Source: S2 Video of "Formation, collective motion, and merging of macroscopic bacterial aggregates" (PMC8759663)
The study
The authors mix the chemotactic bacterium Enterobacter cloacae (isolate Ecc1, from a pond) evenly into soft M9 minimal agar with glucose, pour it into large square culture dishes, and follow the pattern of cell density over about two days at room temperature. They combine whole-plate imaging, microscopy of single cells and agent-based simulation.

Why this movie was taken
It is the reproducibility check. Three independent plates, set up under identical growth conditions, are shown side by side; the middle one is the plate the paper uses for its analysis. There is no fluorescent label: a camera photographs the plate base via a mirror, and bright spots are dense groups of cells (aggregates), each containing many bacteria. Cyan arrows were added by the authors to mark selected spots. One frame every 15 min; the printed clock (h:min) runs from 00:00 to 20:00. Spots are already present at 00:00, so the clock does not appear to start at inoculation. Scale bar 10 mm.

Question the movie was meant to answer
How do the spots behave over time, in number, position, size and brightness, and is this behaviour similar in the three plates?

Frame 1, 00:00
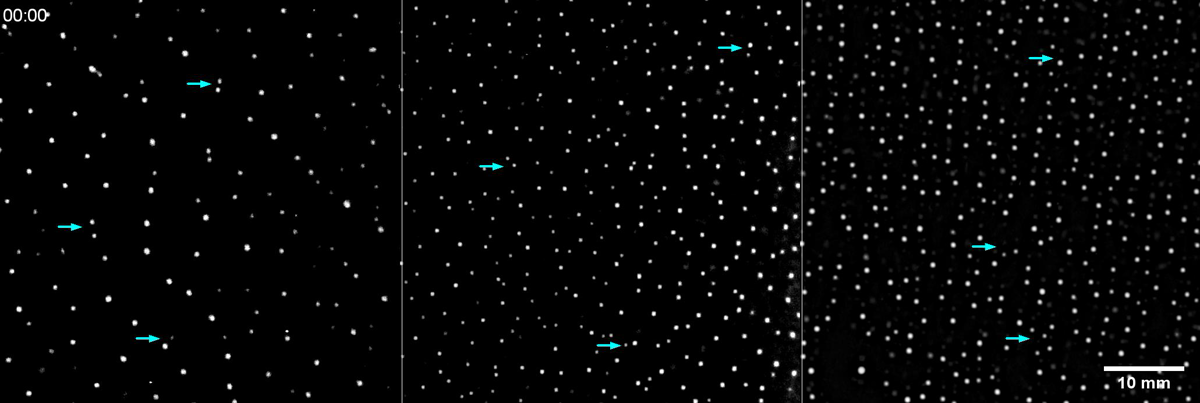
Enterobacter cloacae cells swim through the water-filled pores of the soft agar, running and tumbling while they grow on glucose. In E. coli and Salmonella, cells under some conditions release an attractant, often aspartate, and climb its gradient. A chance crowd then draws in neighbours and strengthens its own signal, while diffusion of cells and attractant opposes the clustering. A similar feedback probably works here, although neither attractant nor single cells can be seen. The experiment asks what such aggregates do once formed, whether they persist, move, merge or dissolve, and whether three independent plates agree.

The initially even population has already broken up into compact aggregates, each about half a millimetre across, with darker, cell-poor agar between them. They rarely touch, as expected if each one drains cells from its surroundings. The left plate holds about 140 aggregates, roughly 4.5 mm apart, against more than 300, roughly 3 mm apart, in each of the other two, so density differs despite identical conditions, perhaps because the plates are at different stages. Some arrows mark unusually close pairs, candidates for interaction. Many faint round spots in the right plate sit at one fixed offset, 1.5 mm, from a bright aggregate and are optical doubles rather than cells. Other faint patches there are diffuse or streaky and have no such partner; these could be real crowds assembling or dispersing.

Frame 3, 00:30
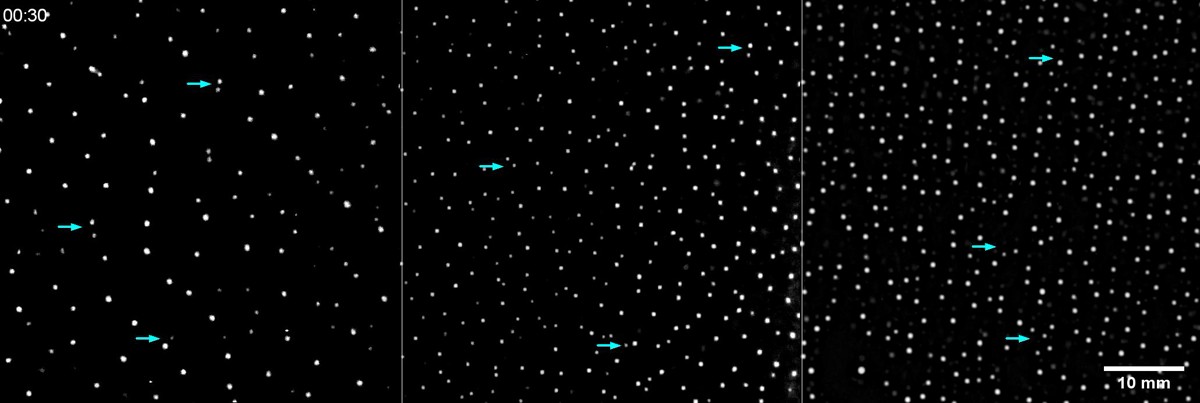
The aggregates hold their positions in all three plates over this half hour, so the pattern is close to steady on this timescale. That is informative, because freely swimming cells in soft agar would probably spread by something like a millimetre in 30 minutes, wider than a typical spot. Continued chemotaxis back toward each centre probably balances this escape, although cells that have stopped swimming would also keep a spot compact; earlier work on E. cloacae plates describes aggregates as groups of nearly immobilised cells (PMC6098138).

The close pairs, including the arrowed ones, remain separate with no clear approach yet, so any attraction between neighbours acts slowly. Aggregates keep their brightness, with no sign of cell loss even among the small ones. In the right plate, a couple of the diffuse patches that have no bright partner start to tighten into small, still dim spots, a first hint that cells are still assembling there, while the rest stay faint.

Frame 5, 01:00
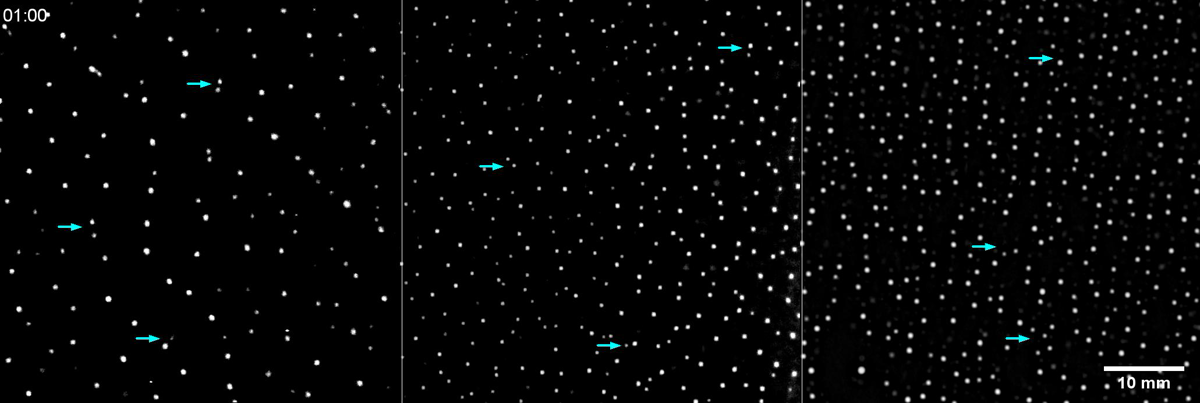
New aggregates are still condensing in the right plate. About a third of the diffuse patches that are not optical doubles have brightened clearly since 00:00, and several streaks have pulled into small compact spots, as expected if cells are still gathering around a self-made attractant peak. The even population had therefore not finished breaking up when the clock started.

Established aggregates keep their positions through a full hour in all three plates, so each centre outlasts many run-and-tumble cycles of its members. A spot is better seen as a maintained crowd than a passing fluctuation, with cells probably escaping and climbing back, although the turnover itself cannot be seen. The close pairs still have two distinct centres, but several gaps of about 1 mm have narrowed by 0.04–0.1 mm. Each shift is near the resolution limit, yet they all point inward, which suggests slow attraction between neighbours. Small aggregates do not fade; the middle plate's dip at 00:45 affects all of its spots at once and comes from one darker exposure.

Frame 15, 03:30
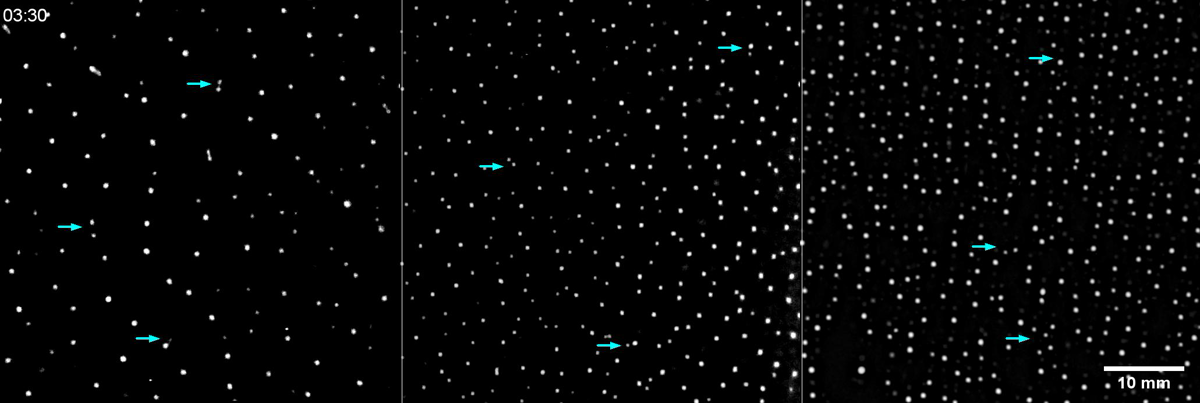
Neighbouring aggregates can now be seen joining in the left and middle plates. In the left plate, the unarrowed pair below the upper arrow starts as two spots about 1.07 mm apart; the gap shrinks steadily to about 0.67 mm, and by 03:30 a bridge of cells links them into one elongated body. A pair near that plate's right edge also becomes a streak, and the upper arrowed pair narrows from 1.1 to 0.9 mm but remains two. In the middle plate, one unequal pair near the left arrow is already a single compact spot, and two other close pairs are bridged.

The approach is only about 0.1 mm per hour, far slower than bacteria swim, so the aggregate probably does not travel as a solid body. More likely, cells that escape on the facing sides meet overlapping attractant fields and settle between the centres, shifting each crowd inward.

In the right plate, pairs are closing but none has clearly joined. Instead, about a third of its independent faint patches have condensed into bright small aggregates, so its number rises slightly. Most well-separated aggregates stay in place, as expected if attraction is short-ranged or balanced on all sides. Some small, isolated ones in the left plate weaken slightly.

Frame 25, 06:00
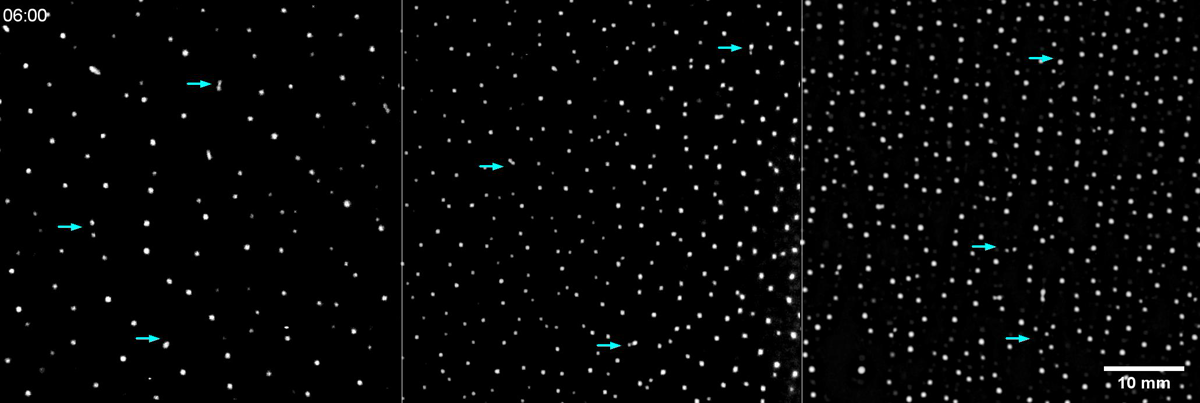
Aggregate fusion now occurs in all three plates, so it is a shared behaviour. In the right plate, several pairs that began 1.2–1.7 mm apart have become single elongated or dumbbell-shaped bodies between about 05:00 and 06:00. In the middle plate, the two faint neighbours just above the lower arrow have closed up into one small spot. In the arrowed pair beside it, the gap shrinks from about 0.9 to 0.65 mm, mostly because the weaker aggregate shifts while the brighter one stays put. This asymmetry fits the idea of a shared attractant field: the larger crowd probably emits more signal, so cells leaving the small one resettle on its facing side.

The left plate shows the same thing in an extreme form. At its lower arrow, a faint small aggregate stretches toward a large bright one, becomes a tail, and is absorbed by 06:00. The upper arrowed pair, still two spots at 03:30, is now joined into one elongated body, and the earlier fused pair is shortening, as if its cells are redistributing around a single centre. The left arrowed pair, the widest, still has two centres about 1.5 mm apart, so starting distance probably sets much of the timing.

Most isolated aggregates hold position.

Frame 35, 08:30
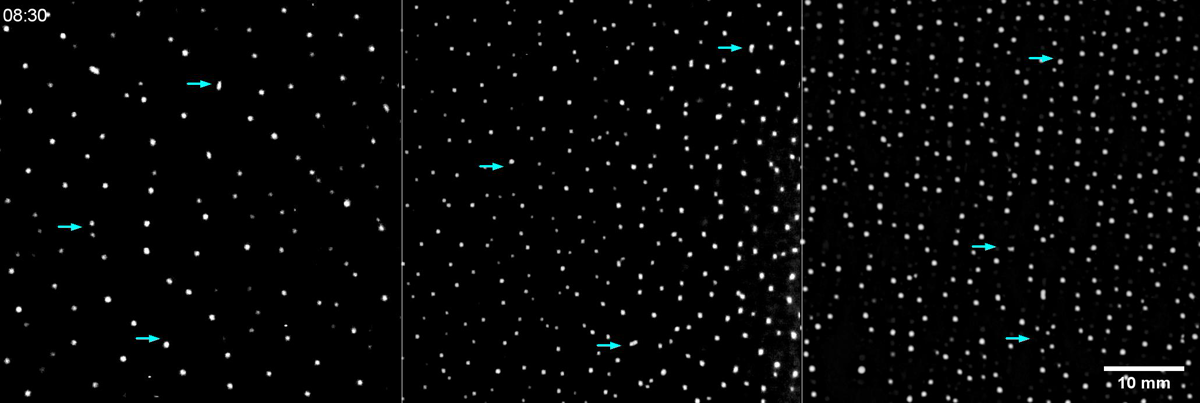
Aggregate fusion spreads to more pairs, most often in the crowded right plate, where about eight more join in these 2.5 hours, against about four in the middle plate. Near the right plate's border with the middle one, two aggregates about 0.75 mm apart at 06:00 become one elongated body by 07:15 and a round spot by about 08:30. A nearby doublet, already joined at 06:00, also rounds up.

This pair took six hours to close from 1.4 to 0.75 mm and then joined within about an hour. Such acceleration is general: pairs approach at about 0.1 mm per hour when far apart and at about 0.3 mm per hour just before joining, probably because attractant fields overlap more steeply at short range. Rounding then suggests that cells resettle around a single attractant peak, rather than two fixed clumps sticking together.

In the middle plate, the left arrowed pair becomes a single spot and the upper and lower arrowed pairs become elongated bodies. The left plate's unarrowed pair is now a short oval, while its left arrowed pair remains two. Most isolated aggregates hold position, so local spacing probably decides which ones merge.

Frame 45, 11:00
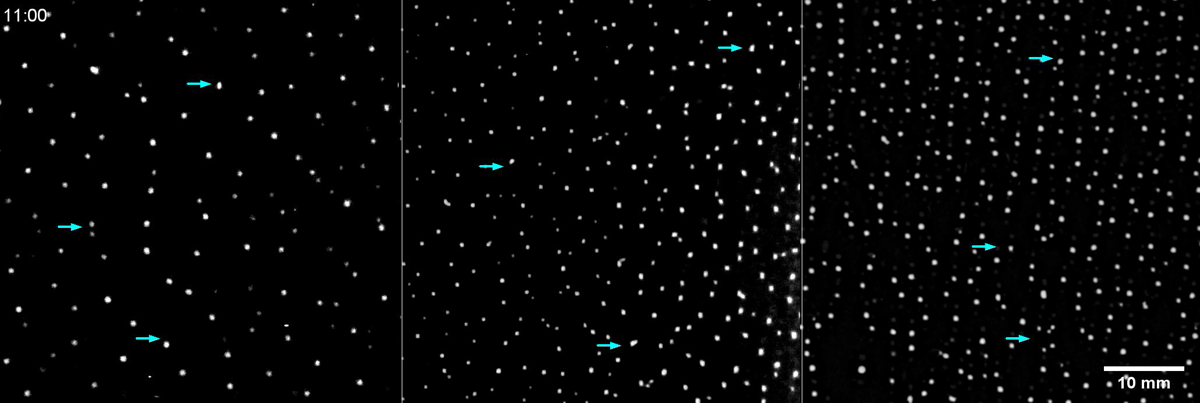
The aggregates keep fusing while earlier mergers round up. At least five new pairs join in the middle plate and about seven in the right plate over these 2.5 hours, so the process shows no slowing. In one right-plate pair, a small aggregate that began 1.4 mm from a large one is drawn out toward it, links by about 09:45 and is a compact part of the larger body by 11:00. The stretched, one-sided shape fits cells streaming up the attractant gradient of the bigger crowd.

In the left plate, the upper arrowed body shortens from a streak toward a compact spot. In the middle plate, the lower arrowed body shrinks from about 1 to 0.8 mm long. Above that arrow, two uneven aggregates become linked into a hook by about 09:45. A bent intermediate is hard to explain as two rigid clumps colliding; a stream of cells between two centres fits better.

Merging does not keep one pace. A doublet of two large aggregates in the middle plate stays elongated throughout, and the left plate's left arrowed pair remains two spots, though its gap has closed to 1.2 mm. Large, equal crowds may round more slowly because each holds its own cells. Most isolated aggregates stay put in all three plates.

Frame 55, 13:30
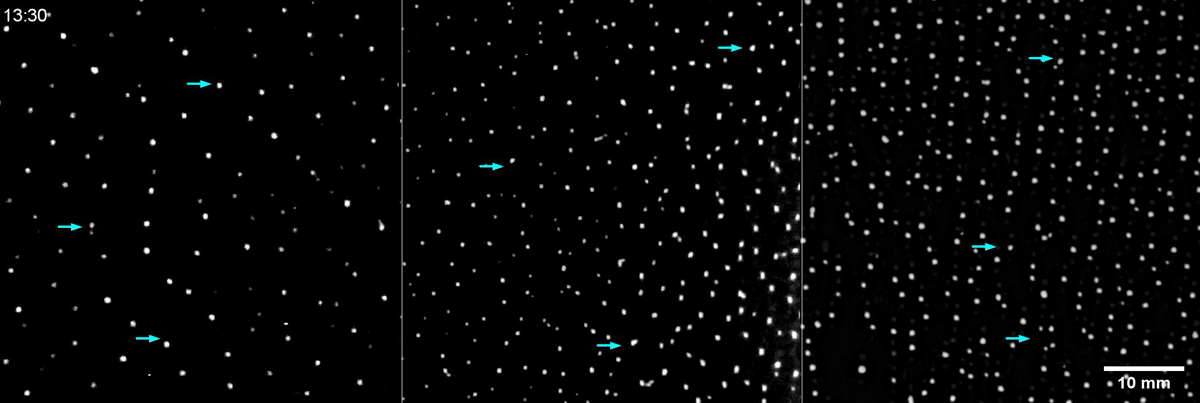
The aggregates continue to join at an undiminished pace, above all in the right plate, where about eight more pairs fuse in these 2.5 hours. Near its border with the middle plate, a pair still separate at 11:00 is one elongated body by 13:30, and a faint neighbour of a large aggregate is absorbed nearby. In the middle plate at least two pairs join, including a small satellite that is drawn into a bright aggregate as a tail. The left plate's left arrowed pair is still two unequal spots, but its gap falls from 1.2 to 0.9 mm.

These late pairs close as quickly over their last hour, about 0.3 mm, as pairs that joined before 08:30. Cells must therefore still move, and something must still guide them toward the neighbour. Widespread loss of motility or of attractant does not fit this.

Reshaping also goes on, more slowly. The middle plate's hook is still bent but its arms grow shorter and thicker, and the lower arrowed body shortens a little. Rounding may lag because the distances are small and the attractant field inside one body is flatter than between two, though this is a guess. Most isolated aggregates stay compact and in place, while a few small faint ones in the left plate fade.

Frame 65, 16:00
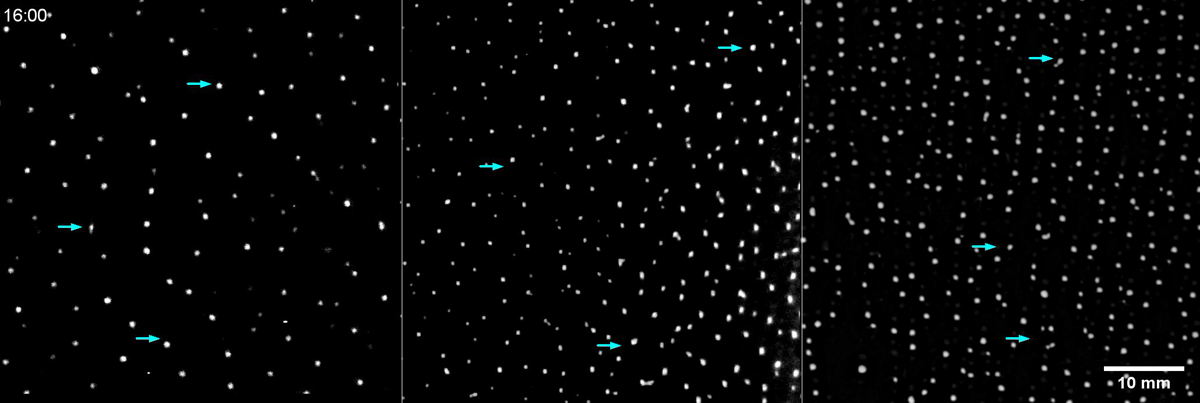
Aggregates go on merging in all three plates, with roughly eight new joins in the middle plate and five in the right plate since 13:30. In the left plate, the left arrowed pair finally closes its gap and forms one short streak by 16:00, ending a slow approach from 1.7 mm that lasted the whole movie so far. It accelerated near the end like the faster pairs, so distance rather than a different mechanism probably made it late.

The right plate shows two stages side by side. The elongated body near its border contracts to an oval, while two large neighbours close by, separate at 13:30, become linked end to end as a bent doublet. Cells there are thus both bridging and resettling.

In the middle plate, the lower arrowed body is now a compact spot, and the hook fills in to a three-cornered wedge, as if its cells slide down both arms toward a common centre. The row of three aggregates at the right margin, by contrast, hardly contracts, perhaps because each is held by neighbours on both sides.

Most isolated aggregates stay where they are. In the right plate they have become slightly broader and paler with almost unchanged total light, which suggests crowds loosening a little rather than losing cells, though a small focus change could contribute.

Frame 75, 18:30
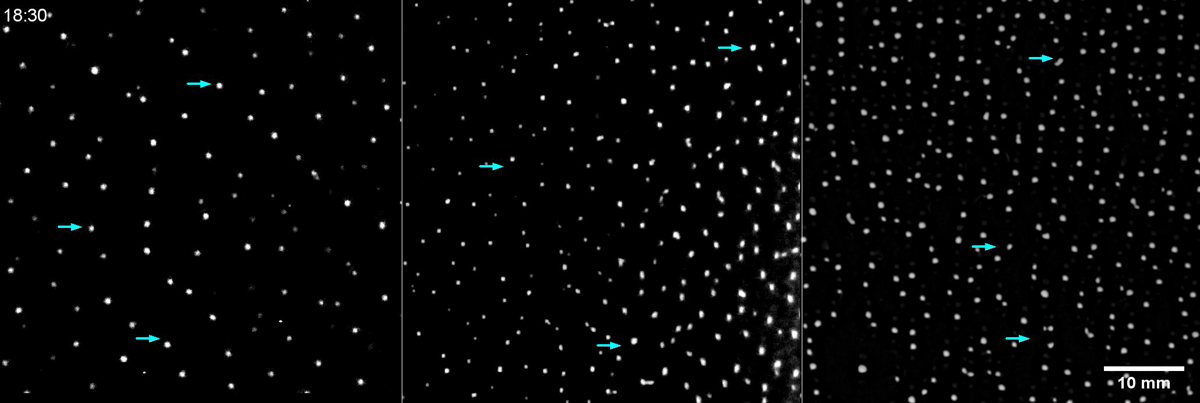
Aggregates still merge, and part of the middle plate now begins to lose them. In the right plate about six more pairs join, including the upper arrowed pair, which links by about 16:30, and a small aggregate that crosses 1.5 mm to a large one as a faint trailing patch. In the middle plate about five pairs join, and a chain of three small aggregates contracts toward one body. The left plate's left arrowed body shortens from a streak to a more compact spot, and the right plate's former elongated border body is now nearly round. Cells therefore still swim and resettle in all three plates.

In the half of the middle plate nearest the left plate, many small aggregates fade: between 17:00 and 18:30 about one in eight loses a third or more of its brightness, against about one in a hundred in the right plate. A fixed speck there does not dim, so exposure is not the cause. Cells are probably leaving these small crowds, either because attractant gradients weaken or because larger neighbours draw them in.

Some shapes persist. The right plate's bent doublet stays bent, though its link thickens, and the middle plate's marginal row stays strung out. The middle plate's hook is now a wedge.

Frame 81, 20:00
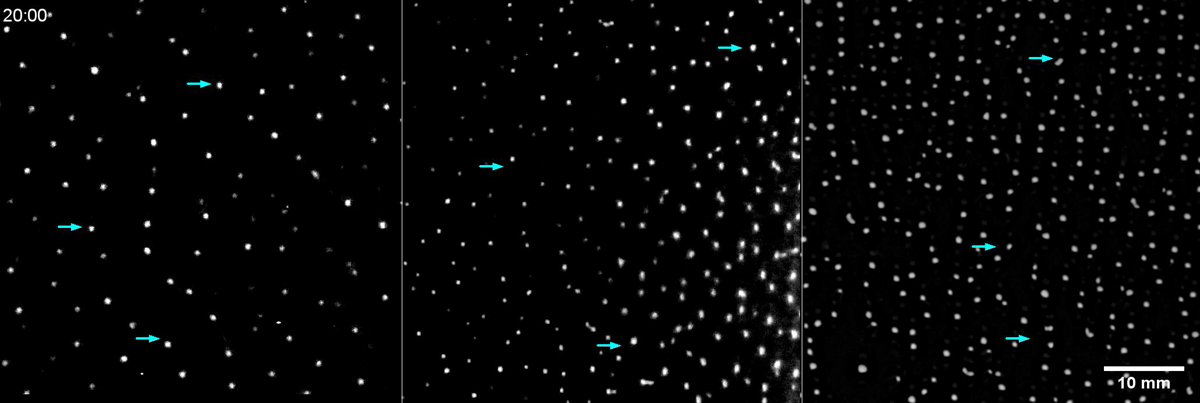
Aggregates in the middle plate are starting to disperse while a few pairs still fuse. In its half nearest the left plate, about one aggregate in six loses a third or more of its brightness in these 90 minutes, and several small ones are almost gone; toward the lower centre, many larger spots look soft-edged and dim. The right plate shows almost no such loss, so the plates are not at the same stage. Earlier work on E. cloacae also saw aggregates disintegrate hours after forming (PMC6098138). In E. coli, aggregates can dissolve while cells stay highly motile, once excess attractant hides the local gradient (PMC5056481). A similar loss of guidance may act here, but glucose or oxygen depletion could too.

Meanwhile some middle-plate pairs join, including a small one beside its border with the left plate, and in the right plate a pair near the lower arrow becomes bridged. The right plate's bent doublet and the marginal row in the middle plate keep their outlines, whereas the former hook is now a blunt, compact wedge.

Across the movie, the plates agree in behaviour. Close neighbours join and usually round up, while isolated aggregates mostly hold position or, if small, fade. Density, merger timing and the onset of dispersal differ.

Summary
Enterobacter cloacae cells in soft agar gather into dense aggregates about half a millimetre across, probably because swimming cells climb an attractant they release themselves, although neither single cells nor attractant is visible here. At 00:00 most aggregates already stand a few millimetres apart with cell-poor agar between them. In the right plate, some diffuse patches are still condensing into new aggregates until about 03:30; many other faint spots there are optical doubles.

Close neighbours then join. Fusion is visible in the left and middle plates by 03:30 and in all three by 06:00, and it continues to the end, with some 80 pairs followed to joining. Pairs creep together at about 0.1 mm per hour, accelerate to about 0.3 mm in the last hour, bridge, and usually round up over one to several hours. Pairs that join late close as fast as early ones, so cells must still be motile and guided. Close-up microscopy from the same study shows a front advancing at a similarly slow pace, about 60 µm in 80 minutes (S3 Video).

From about 17:00, small aggregates in one half of the middle plate fade, the start of dispersal. A longer recording of that plate (S1 Video), in which this clock's 00:00 falls near 20 h, shows the same area empty within about four hours of this movie's end.

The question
The movie answers most of this. Number falls by about a fifth: from about 140 to 110 on the left and 320 to 245 in the middle, while the right plate first rises slightly, to about 345, and then falls to about 280. Pairs become one in every plate, and small, faint aggregates also fade. Most aggregates move only about 0.3 mm in 20 hours once the plate's shared drift is removed; partners within about 1.5 mm close up and fuse. Merged bodies elongate and then usually become compact, though some bent or linked ones persist at 20:00.

The plates share this sequence but differ in aggregate density, merger timing and dispersal, which is clear only in the middle plate.

Size and brightness are answered partly. In the right plate, isolated aggregates widen from about 0.52 to 0.62 mm while their peak falls and their total light hardly changes, so they seem to loosen rather than grow; a focus change cannot be excluded. In the other plates many spots are saturated, and exposure flicker and the middle plate's growing marginal haze limit such claims.

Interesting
1. Merging keeps its speed for 20 hours, yet some bodies, such as the right plate's bent doublet, are slow to round. Perhaps cells follow steep gradients between crowds but lack a clear gradient inside one body. The unchanged closing speed is clear, the cause is not. Tracking a sparse fluorescent subpopulation, or photobleaching part of a bent body, would show whether cells still exchange.

2. In unequal pairs the weaker aggregate does most of the moving: in 75 of 84 pairs it shifted further, typically 0.4–0.5 mm against 0.2 mm in the four hours before joining. Larger crowds may emit more attractant and recruit cells from smaller ones. The asymmetry is well supported, its cause is not. Spotting aggregates of known size at set distances would test it.

3. Aggregate spacing differs between plates, about 4.5 mm in the left and 3 mm in the others, despite nominally identical conditions. Inoculum, agar stiffness or age could differ, or early mergers could have thinned the left plate. The difference is clear, its origin unknown. Filming from inoculation while varying cell density and agar concentration would separate these.

